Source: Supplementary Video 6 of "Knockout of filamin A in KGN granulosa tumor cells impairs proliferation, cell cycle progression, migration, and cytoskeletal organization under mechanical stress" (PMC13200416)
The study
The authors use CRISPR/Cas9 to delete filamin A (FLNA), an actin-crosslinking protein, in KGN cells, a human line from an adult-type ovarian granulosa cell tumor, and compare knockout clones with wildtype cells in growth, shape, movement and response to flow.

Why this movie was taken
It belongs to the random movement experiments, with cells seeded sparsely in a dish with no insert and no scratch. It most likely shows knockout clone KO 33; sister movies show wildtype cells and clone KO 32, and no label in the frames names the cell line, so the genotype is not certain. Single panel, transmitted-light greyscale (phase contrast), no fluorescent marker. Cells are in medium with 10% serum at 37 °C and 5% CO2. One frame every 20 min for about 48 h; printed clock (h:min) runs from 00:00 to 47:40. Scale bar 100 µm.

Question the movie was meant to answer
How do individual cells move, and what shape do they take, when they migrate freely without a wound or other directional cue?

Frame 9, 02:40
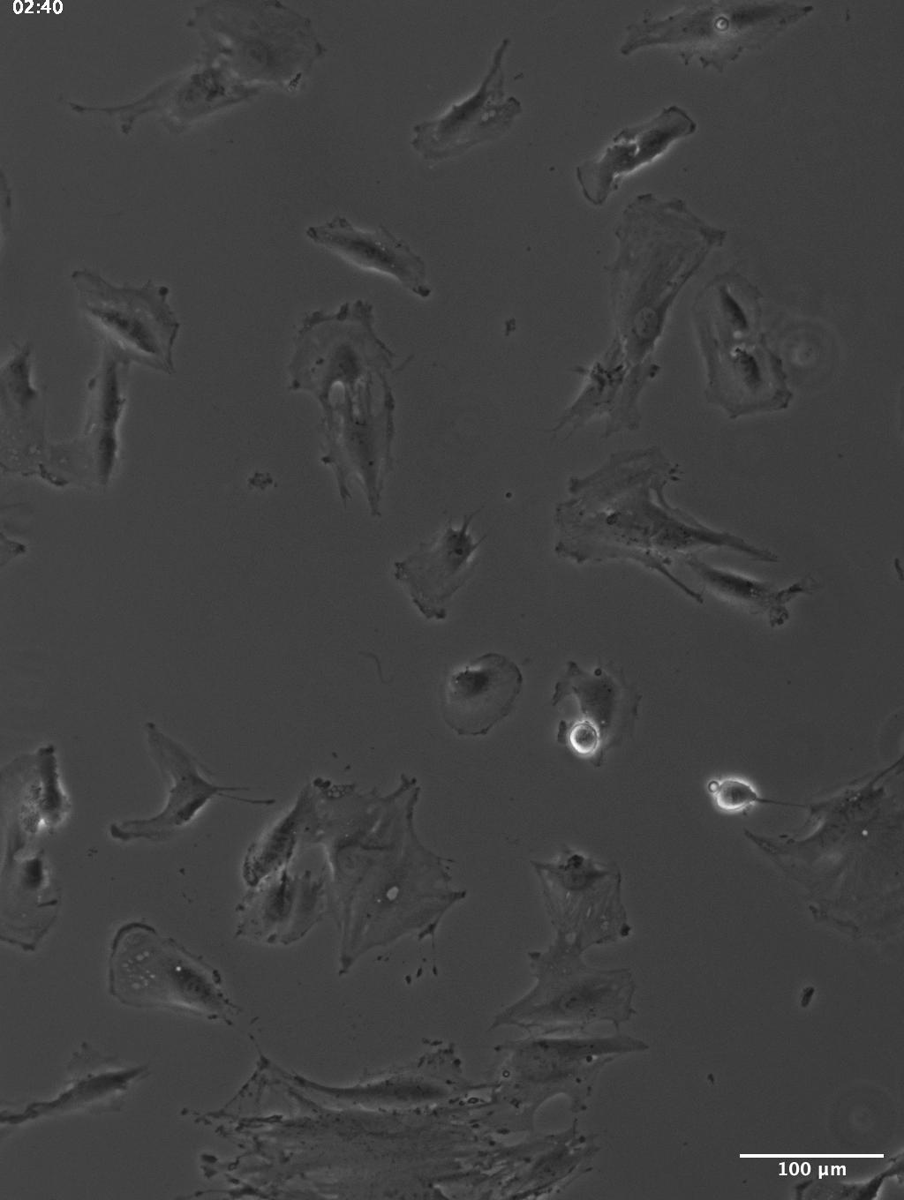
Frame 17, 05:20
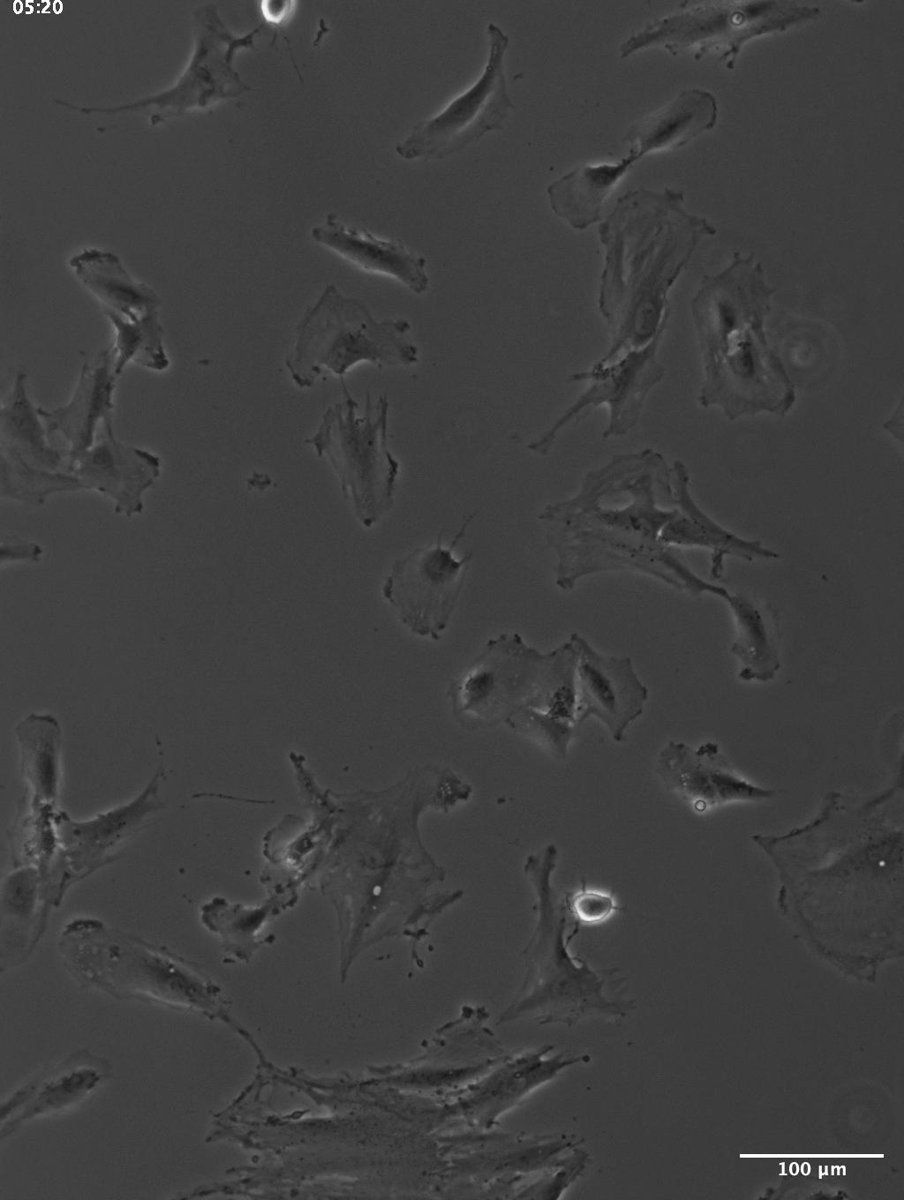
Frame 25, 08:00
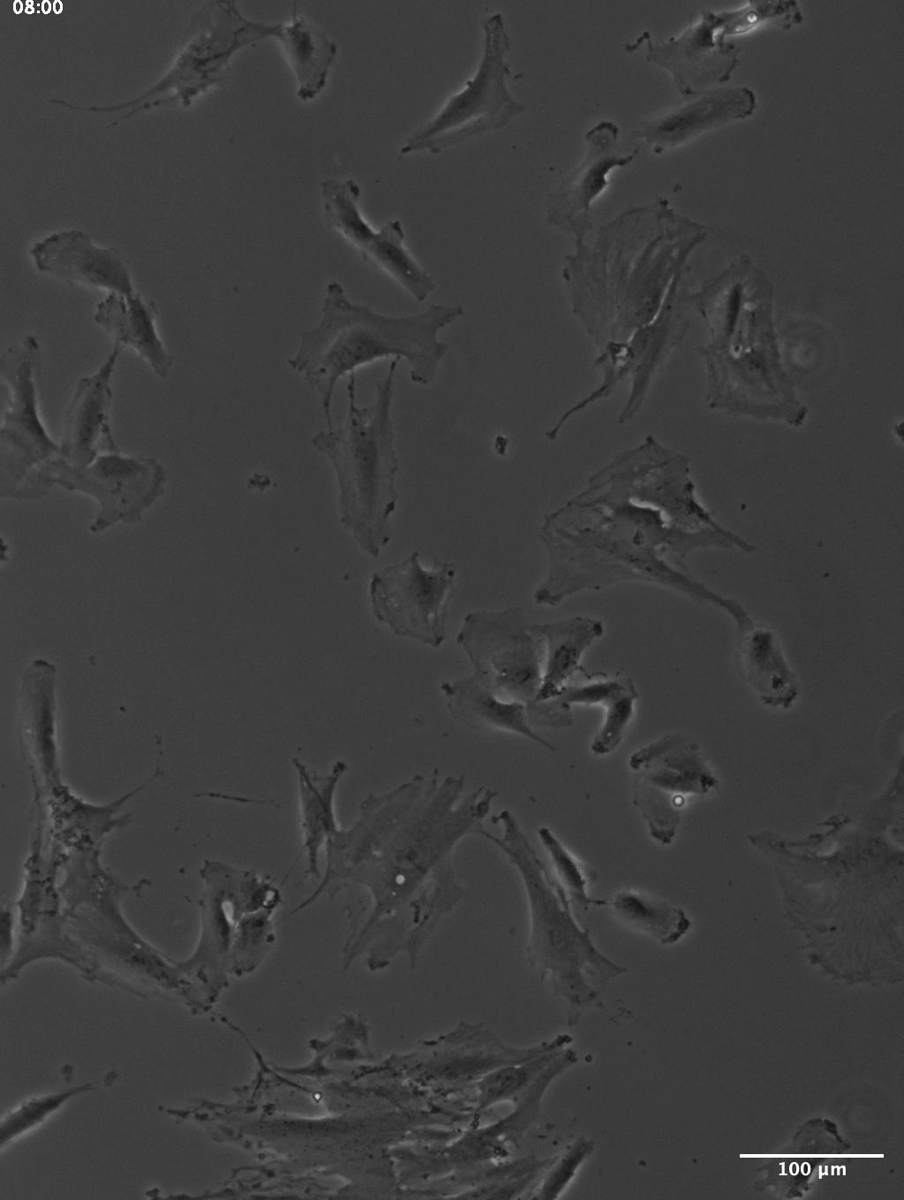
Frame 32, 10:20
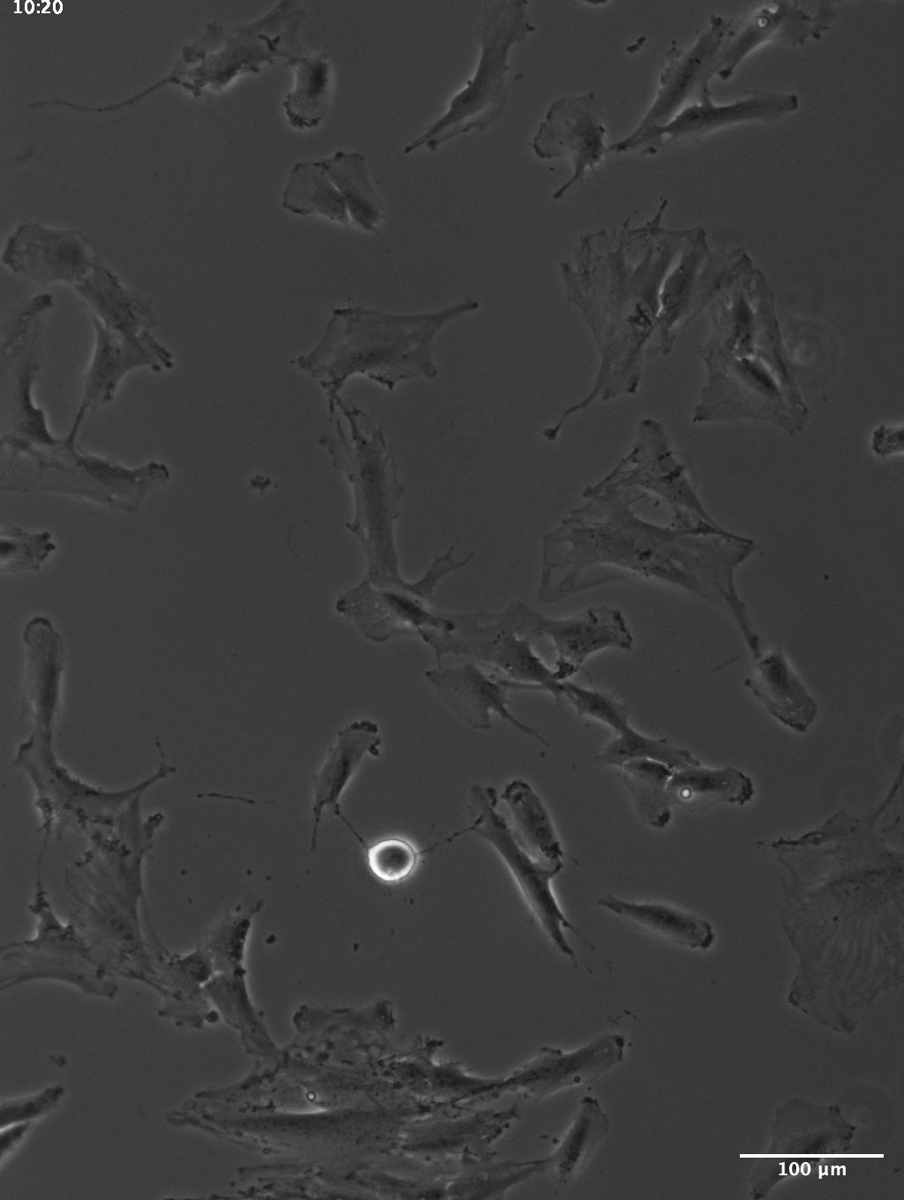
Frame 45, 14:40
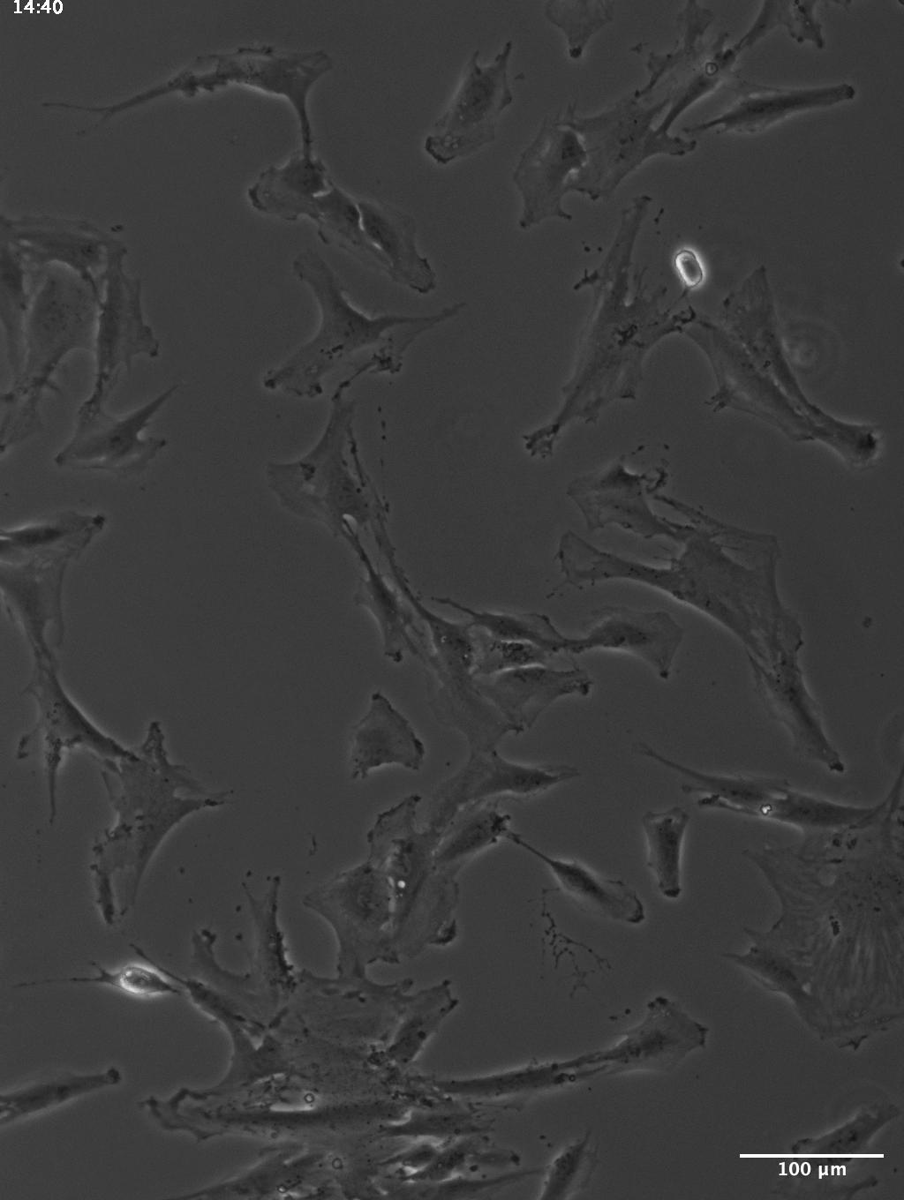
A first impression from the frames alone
A new cell process grows along an abandoned tail strip and ends near the strip's far tip. The forked cell leaves a thin horizontal strip on the dish, visible after 04:00 and isolated from any cell body until about 10:40. At 12:00 and 13:20 a cell of the left group has a long arm lying on the same line, with its tip within a few micrometres of the strip's former end. By 14:40 the arm has partly withdrawn. Matching direction, lateral position and end point makes reuse of the residue plausible. It is a more specific case than the later cell that aligned with the branched residue. Retraction fibres and deposited matrix are known to be able to guide cells. Here, whether the strip was followed, reabsorbed or met by chance is inference, and so is whether the arm belongs to the cell that made it.

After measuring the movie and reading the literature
Cell extends along, then clears, another's abandoned tail
In one fully measured event, a crawling tumour cell reached a 55-micrometre strip of tail that a different cell had left on the dish six hours earlier, narrowed its broad front into an arm along it, stopped near its far end, and pulled back leaving the strip gone; two residues in another knockout clone were overgrown in a similar way.

What is not shown comes first: no test here proves that the strip steered the arm. That needs strip removal, or many encounters scored against rotated copies; the rotated test done was weak at the main strip and unsupportive at a second residue.

When a crawling cell fails to pull in its tail, part can stay on the dish. Here a small forked cell moves left and leaves a strip about 56 um long, isolated from 05:00 to 11:00. Dark beads shift along it, so its interior profile correlates only 0.31 over 20 min, against 0.93 for a static residue in the same movie. That suggests, but does not prove, a membrane-bound fragment active without a cell body.

At 11:20 the front of another, larger cell touches the near end. This cell came from below; the maker sits above it. The front, 18-25 um tall, becomes an arm 5-11 um wide on the strip and by 13:00-13:20 ends where the strip's tip had been. The match is imperfect: from frame 39 the end ruffle bends 3-10 um off the line. By 14:20 the arm has withdrawn and by frame 46 the strip's site equals background. About a tenth of its darkness had gone before contact. So the observation holds, with two additions: the arm is not the maker's, and the strip is removed.

Of four isolated residues that an edge reached, all four were extended over: the strip and a bead column here, and one each in two KO 32 movies. A process ended at the far end in three of four. Loss to background was seen in two of four, the strip and a T-shaped residue whose taker then rounded up; the fork was not cleared. The taker is a different cell for the strip, probably for the fork, unknown for the others. Two residues never reached lasted about 23 and 19 h, one of them shrinking. A debris flake was carried off without an arm forming, so picking things up is general. One wildtype movie left no usable residue; no genotype claim follows.

The best reading is adhesive following on contact plus clearance (about 0.6). Chance and fusion are not excluded; the front was already pointing there.

The source paper's text searched, Fig. 5 and supplementary captions mention none of this. It closely resembles fibroblast tracks 'read and erased' by cancer cells (PMC10431708). What is left is a label-free, same-line example with a thick, changing tail: a new case of a known kind.

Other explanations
1) Chance crossing by a protrusion already going right. For: the ruffle pointed that way by frames 33-34; the last third deviates; weak rotated test. Against: front narrows from 18-25 to 5-11 um and stops at the strip's tip; two further end-point matches. About 0.17.
2) Membrane fusion or re-joining: the fragment becomes the new cell's process. For: moving beads; the KO 32 fork keeps its far tip and thickens from the contact end over 1-2 h and is not cleared. Against: in the main movie a fresh ruffle grows beside the strip with its tip still separate at frame 39. No cytoplasmic marker. About 0.13.
3) The strip decayed by itself and its loss under the arm is coincidence. For: about 10% darkness loss and some shortening before contact; an untouched KO 32 residue shrinks. Against: most of the strip remained until contact at frame 35 and all was gone by frame 46; another residue stayed about 23 h. About 0.07.
4) The maker's own tail never detached. Against: bare gap at frames 16-34; another cell's arm. About 0.03.
5) Any object is picked up: a debris flake in KO 33 scratch was carried off without an arm along it. So clearance is not specific to tails; one flake is a weak control for alignment.
6) Drift, focus or display artefact: excluded.

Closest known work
PMC10431708 (opened), Fibroblasts generate topographical cues that steer cancer cell migration. Same: membranous retraction-fibre tracks stay on the dish, sometimes pearl, are strong adhesion cues, cells spread along them, and they disappear under the cell by clathrin- and actin-dependent uptake ('read and erased'). Differs: branched tubular networks from fibroblasts read by carcinoma cells. Left as new: a single thick tail with moving beads, maker and taker from one granulosa tumour line lacking filamin A (by file order), and an arm that extends then withdraws at one strip.
PMC8257581 (abstract only), Cell migration guided by long-lived spatial memory: cells modify the surface and this guides later movement; no visible removable tail.
PMC11473597 and PMC9786993 (abstracts only), migrasome reviews: vesicles on retraction fibres and content transfer; not arm guidance.
PMC3808352 (abstract only): filamin-A-null neutrophils retract their rear poorly; a possible reason for tails left by knockout cells, not tested here.

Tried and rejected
A second, noise-normalised residue detector found mainly background and cell edges and missed the known strip; dropped. The first detector and its stricter form found the strip but missed the maker's vertical residue, so absence in WT means little; the scratch movies were screened at every second frame. Many detections were cell edges, debris or tails still attached, so no knockout-versus-wildtype rate is claimed. The rotated-copy test gave no support at the KO 32 fork (cell body fills one side; +10 and +20 deg copies score above 0 deg) and is weak at the main strip. The fork on/off darkness comparison was spoiled by neighbouring cells, and the bead-column one after frame 58 by the cell beside it. Long-range attraction and a preference for residues over all protrusions were not established.

